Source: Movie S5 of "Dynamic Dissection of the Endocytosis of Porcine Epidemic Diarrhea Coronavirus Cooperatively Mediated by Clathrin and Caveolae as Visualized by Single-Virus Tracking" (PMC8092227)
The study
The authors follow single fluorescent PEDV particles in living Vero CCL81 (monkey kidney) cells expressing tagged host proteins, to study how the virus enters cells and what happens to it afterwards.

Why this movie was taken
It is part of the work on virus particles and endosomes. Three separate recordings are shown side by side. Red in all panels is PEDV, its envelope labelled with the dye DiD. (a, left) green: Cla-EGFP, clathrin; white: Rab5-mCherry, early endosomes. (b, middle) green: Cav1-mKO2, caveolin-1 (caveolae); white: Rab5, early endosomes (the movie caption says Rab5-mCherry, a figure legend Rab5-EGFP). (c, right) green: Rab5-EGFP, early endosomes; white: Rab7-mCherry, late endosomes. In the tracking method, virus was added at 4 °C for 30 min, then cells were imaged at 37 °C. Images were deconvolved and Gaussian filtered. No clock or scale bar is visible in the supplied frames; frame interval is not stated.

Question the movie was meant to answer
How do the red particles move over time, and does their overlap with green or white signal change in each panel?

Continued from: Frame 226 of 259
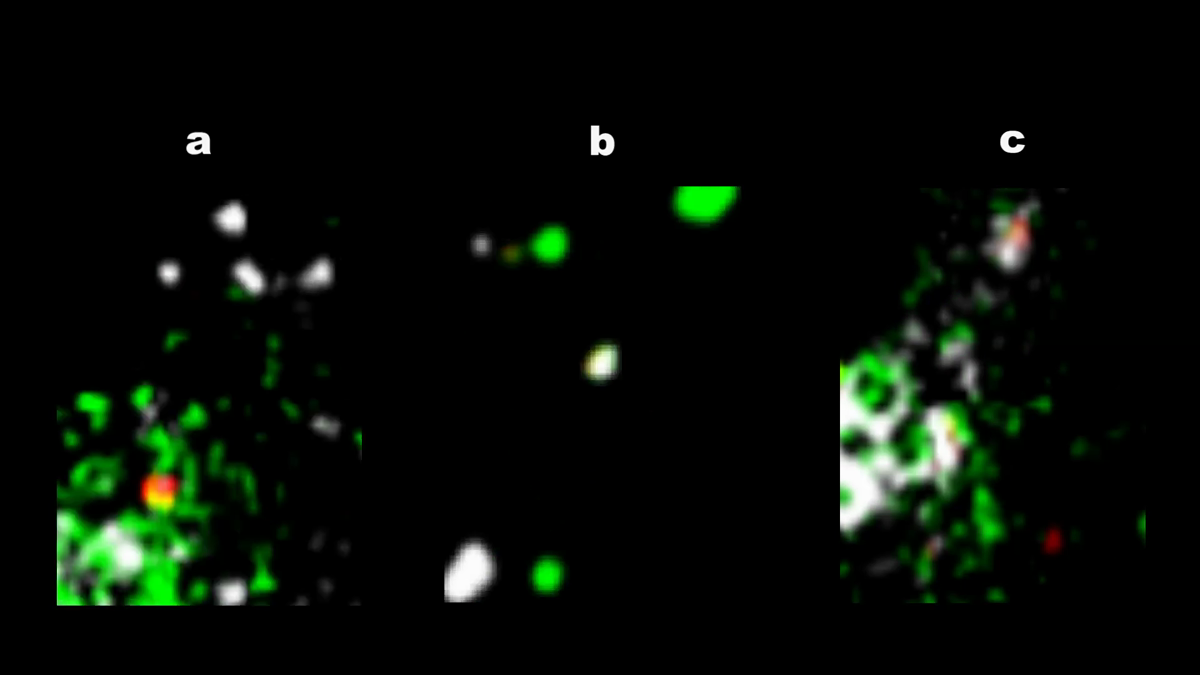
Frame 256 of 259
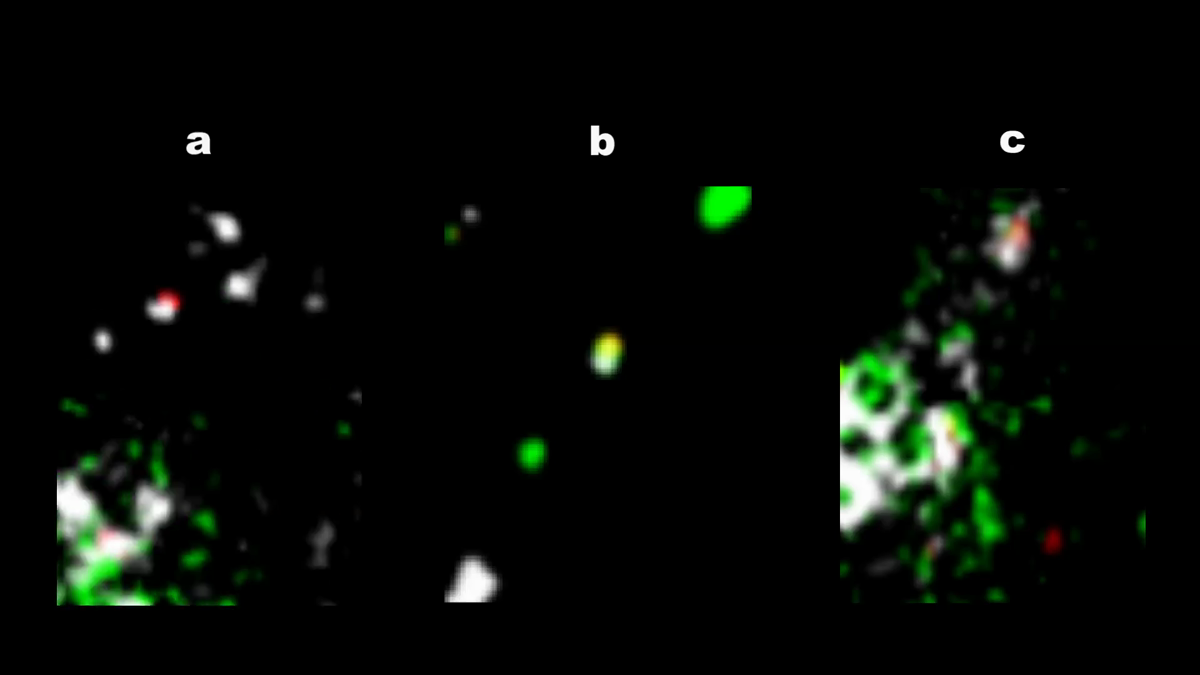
PEDV in a now enters Rab5-rich membrane, the nearest this cell comes to a clathrin-to-early-endosome handover. Rab5 first covers most of the virus where it paused, then surrounds it as it moves outward, with clathrin still over its core. Rab5 then drops away, leaving clathrin at one side, and next the virus has neither marker. After what would be a long step back, Rab5 covers most of a particle again, with only a little clathrin at the rim; this jump is long enough that a different virus is possible. The sequence fits clathrin loss with repeated, reversible early endosome docking, but focus changes could hide a partner. Finally, weak virus signal lies in a large Rab5 cluster while another particle abuts an outlying Rab5 body, near where a second virus appeared earlier; neither can be securely matched to the tracked virus, so lasting delivery is unproven.

In b, Rab5 first swells to cover the whole virus, then contracts to one end, exposing caveolin-1 over the other, again supporting a carrier with both. A second virus brightens beside a small Rab5 body, carrying some caveolin-1, then fades at the field edge. Panel b then stops changing, so its recording has apparently ended; c remains frozen.

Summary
PEDV uses endocytic carriers to reach compartments whose changing pH and proteases can help its envelope fuse. In other work, PEDV entered Vero cells through clathrin and caveolin-1 routes and passed from early to late endosomes (PMC7011528). The frame interval is unknown, so times here are frame numbers; each image is held for five frames, giving 52 time points. Panel c gives no new image after 121, and b none after 241.

In a, one virus kept fluctuating clathrin and hardly moved from frame 1 until about frame 221. Rab5 capped it until about 61, then left. By 226 the virus had stepped away from the dense clathrin region, and by 256 it had met Rab5 repeatedly while clathrin fell, though its identity became uncertain at the end.

In b, early caveolin-1 flickered, then built up on the still virus from about 36 to 61. The virus moved off by 71, gained Rab5 by 76 and ran with both proteins through 91–106. The pair persisted, with varying overlap, to 241.

In c, what is probably one virus shuttled back and forth with Rab5 from about 11 to 101. From 106 to 121 a virus moved with a Rab7 body.

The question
The movie answers this partly. Viruses alternate pauses, back-and-forth shifts and long directed steps, and overlap does change.

Panel b is clearest: caveolin-1 rises before departure (36–61), then Rab5 joins and travels with the virus (76–106), without lasting caveolin-1 loss (241). In a, clathrin overlap grows early (1–21) and persists; long Rab5 contact (1–61) ends without handover, and late docking (231–256) does not prove one. In c, joint motion with Rab5 and then with Rab7 is visible, some of it shared with whole-network drift, but no single securely tracked virus exchanges one for the other. Nothing shows genome release.

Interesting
1. The virus in a kept clathrin well above chance from about frame 11 to 141; later losses and crowding make the overlap less certain. It could occupy a stalled pit, a clathrin plaque or a clathrin-bearing endosome. Elsewhere, pits last about one minute and plaques several (PMC2731173), but without a clock these cannot be told apart. Timed TIRF imaging with dynamin and auxilin, plus a surface-accessibility assay, would separate them.

2. Caveolin-1 built up before the virus moved in b, stayed with the moving Rab5 carrier, and a neighbouring caveolin-1 body briefly bridged to it (196). Caveolin-1 may remain as a domain on the early endosome. Confidence is moderate, because bleed-through or overexpression could contribute. Single-label controls, endogenous tagging and correlative electron microscopy would test it.

3. Rab5 repeatedly showed inside openings of Rab7-rich rings in c, strikingly at its last image (121). These may be hybrid, maturing endosomes, clustered separate ones or enlargement caused by Rab overexpression. Confidence is low: saturated Rab7 hides Rab5 on the same membrane, and on average Rab5 was no richer in the gaps than around the network. Unsaturated super-resolution imaging of endogenous Rabs, with and without virus, would distinguish these.

